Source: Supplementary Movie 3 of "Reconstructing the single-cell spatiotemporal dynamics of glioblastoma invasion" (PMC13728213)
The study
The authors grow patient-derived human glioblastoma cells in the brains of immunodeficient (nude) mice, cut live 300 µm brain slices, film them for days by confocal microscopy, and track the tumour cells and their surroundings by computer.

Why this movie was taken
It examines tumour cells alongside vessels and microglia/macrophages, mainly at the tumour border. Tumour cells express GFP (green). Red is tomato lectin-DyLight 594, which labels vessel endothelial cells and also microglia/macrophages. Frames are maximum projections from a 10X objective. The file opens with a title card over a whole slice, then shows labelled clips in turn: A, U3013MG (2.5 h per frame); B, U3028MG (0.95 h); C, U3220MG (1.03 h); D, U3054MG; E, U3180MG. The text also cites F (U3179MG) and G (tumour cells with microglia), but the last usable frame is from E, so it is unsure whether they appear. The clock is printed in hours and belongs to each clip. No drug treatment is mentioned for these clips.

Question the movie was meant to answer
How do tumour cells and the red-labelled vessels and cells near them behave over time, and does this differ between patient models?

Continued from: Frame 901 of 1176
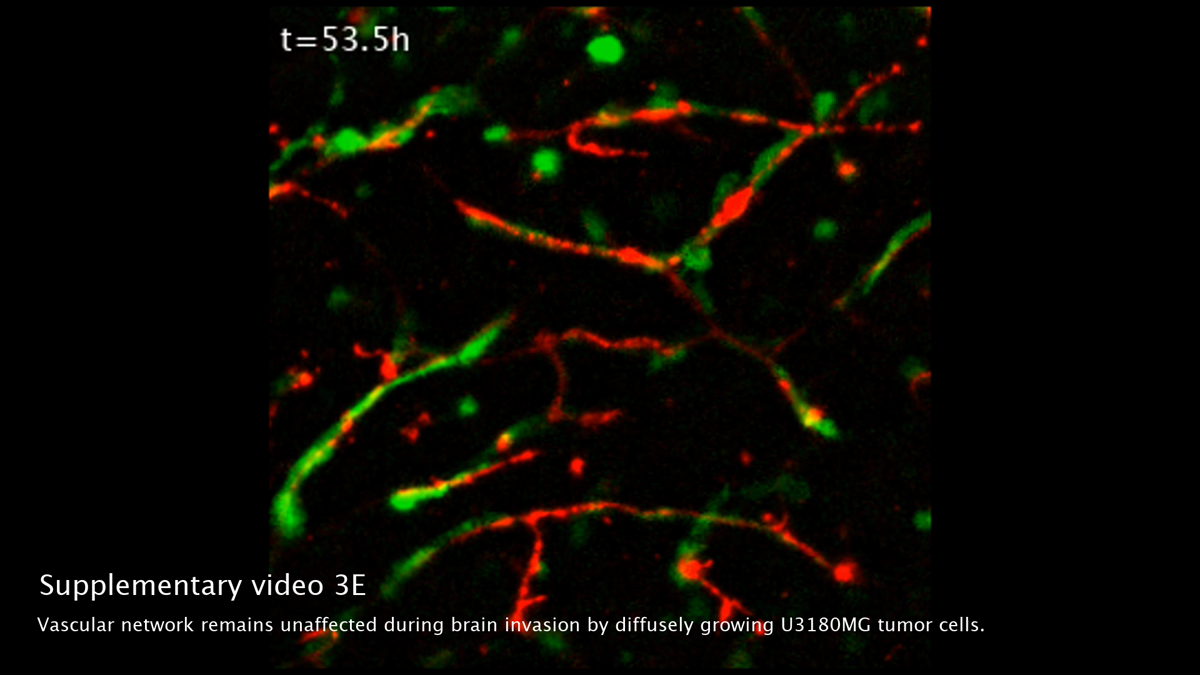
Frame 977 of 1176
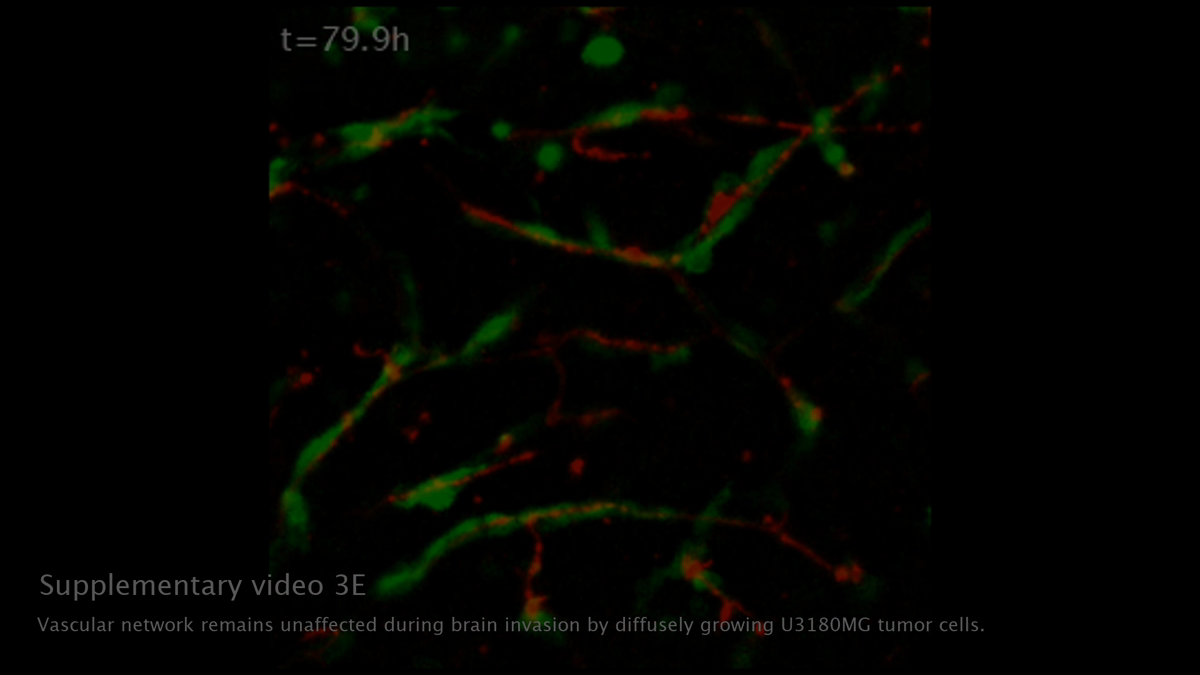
U3180MG cells keep trading places along the vessel walls while the vessels themselves hold still, so track use here looks like adhesion and migration without strong net pull. Along the lower arc, tumour cover spreads from one end and meets signal already beyond the side branch, becoming nearly continuous by about 64 h, through advancing or elongating cells. Over the same time, the near-continuous sheath on the lower left vessel thins between thicker cell bodies, especially at its fork, without breaking up completely, so cells there shift along the wall or stretch apart. The tumour cell at the blunt end of the short vessel slides along it, then bulges off its side, perhaps preparing to detach or change direction.

The central fork, hairpin and arc keep their positions and main connections, supporting the caption's preserved architecture, although thin links remain dim and beaded. The two bright rounded parenchymal cells still barely move, while tumour cover on the right arm of the central fork thickens. The lectin-positive swelling there broadens and turns granular, more like a perivascular macrophage than vessel wall. The final dimming is a fade at 79.9 h.

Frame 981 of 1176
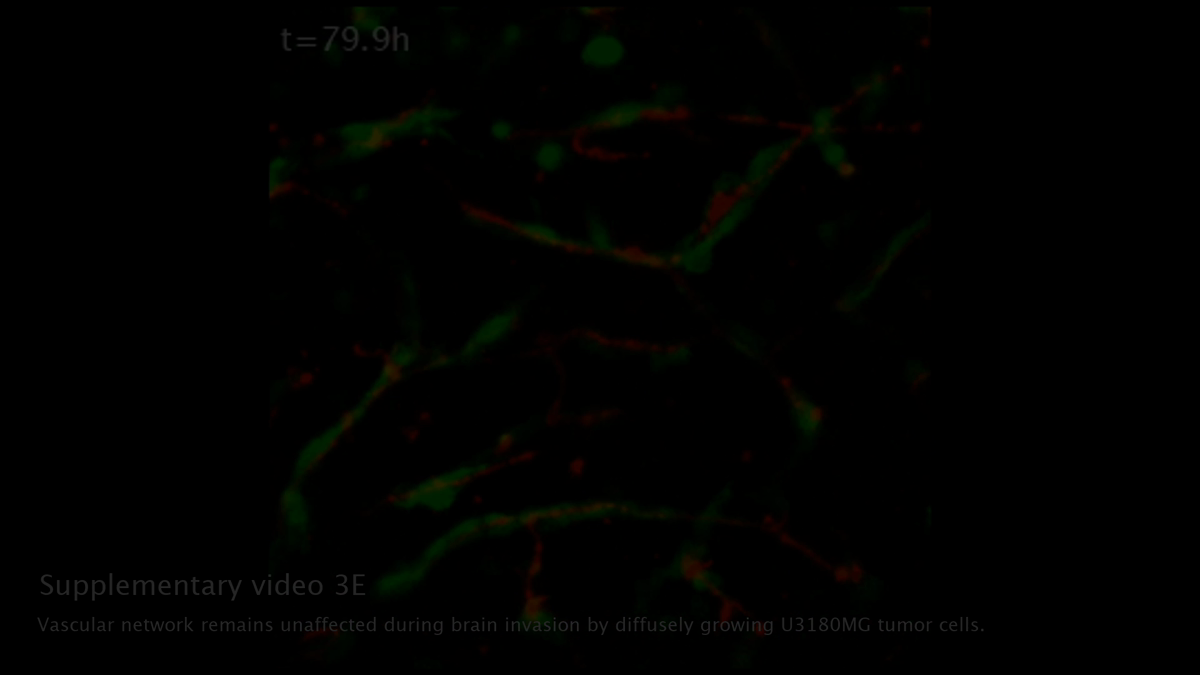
The U3180MG slice does not change here. The clock holds at 79.9 h, every tumour cell, vessel and lectin-positive body keeps its place and shape, and GFP, lectin and caption dim together, so this is the clip fading out rather than cell death or vessel loss.

The held time point shows tumour cells and a connected vascular scaffold still coexisting: GFP-positive cells line the lower arc and both arms of the central fork without having visibly collapsed either. On the lower left vessel, thin GFP signal bridges the thicker cell bodies, so long processes or overlapping cells probably keep them in series. A short GFP-positive projection stands off the fork's left arm at an angle. It could be a cell leaving the vessel, joining it or probing the parenchyma, and a still projection cannot tell which.

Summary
Human glioblastoma cells enter a living brain slice in which host capillaries, without blood flow, serve as adhesive tracks and probable microglia/macrophages share the border. Each patient model used this setting differently. U3013MG advanced behind large lectin-positive cells; tumour cells became common from about 40 h and dense later, while most capillaries faded in place and the long outer one retracted from its free end between about 100 and 130 h. U3028MG stayed sparse and motile, with a probable division: cells appeared by 8.5 h, and the central vessel loop was in faint pieces by 59.8 h. U3220MG gradually built a chain along one vessel and coated its trunk by 64.9 h, while many vessels survived. U3054MG began on vessels, though some cells crossed freely between them; the central fork was displaced between 34.8 and 68 h, one arm parted between 83.7 and 85.3 h, and the straightened vessel snapped between 102.7 and 104.3 h. U3180MG cells moved along capillaries whose main connections held to 79.9 h, despite some thinning and beading. Tumour or pericyte pull, myeloid activity, slicing and lost flow are possible causes of vessel damage, none of them proven. Lost flow alone is a weak explanation, since hippocampal slice cultures keep an elaborate vessel network without it (PMC3042620).

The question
The movie answers this partly. It shows clearly that behaviour differs between these clips: extensive vessel loss with dense takeover (U3013MG, frames 105–255), breakdown around sparse cells (U3028MG, 261–403), vessel co-option with largely local damage (U3220MG, 411–615), displacement and rupture (U3054MG, 621–775), and co-option with preserved architecture (U3180MG, 777–981). It cannot show that patient origin causes the difference, because each of these models has one field, with different starting states, durations and sampling. Nor does it prove that tumour cells cause vessel loss: beading preceded visible contact in U3028MG and U3220MG, and this movie shows no tumour-free slice. In another movie of the same paper (Movie 1A), capillaries in a normal part of a tumour-bearing slice stay connected, but only for about 23 h. Lectin does not separate myeloid cells from endothelial debris, and its brightness steps up once within the U3220MG clip. Two later clips follow the last note: in F (U3179MG) the main vessels persist to 71.9 h, and in G U3013MG cells carry lectin-positive signal as they move.

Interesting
First, the U3054MG fork moved away from a stationary lectin-positive body, straightened, then failed, with its two stumps withdrawing in opposite directions within 1.6 h (frames 621–769). I am fairly confident of tension, less so of its source. Tumour cells may pull directly, or make pericytes contract, as glioblastoma cells do in other brain slices (PMC4102477). Laser-cutting a vessel and measuring recoil, with myosin blocked in tumour cells or in pericytes, would test it.

Second, large lectin-positive cells entered the U3013MG capillary bed before most tumour cells (frames 105–229). They could prepare the route or merely respond to slicing or tumour signals. The order is fairly sure, the role is not. In Movie 5 of the same paper, U3013MG cells still line cortical vessels in clodronate-treated slices, although I did not measure how far myeloid cells were depleted there. Myeloid reporter mice, CSF1R inhibition and tumour-free slices would separate these.

Third, nearly immobile rounded cells coexist with mobile spindle cells in U3180MG (frames 777–981), and a bright oval cell in U3220MG barely moved. They could be quiescent, stressed or lacking a track, though brief bulges or small bodies beside them suggest they are not inert. The immobility is clear, the state is a guess. Cell-cycle and death reporters with longer tracking would distinguish these.

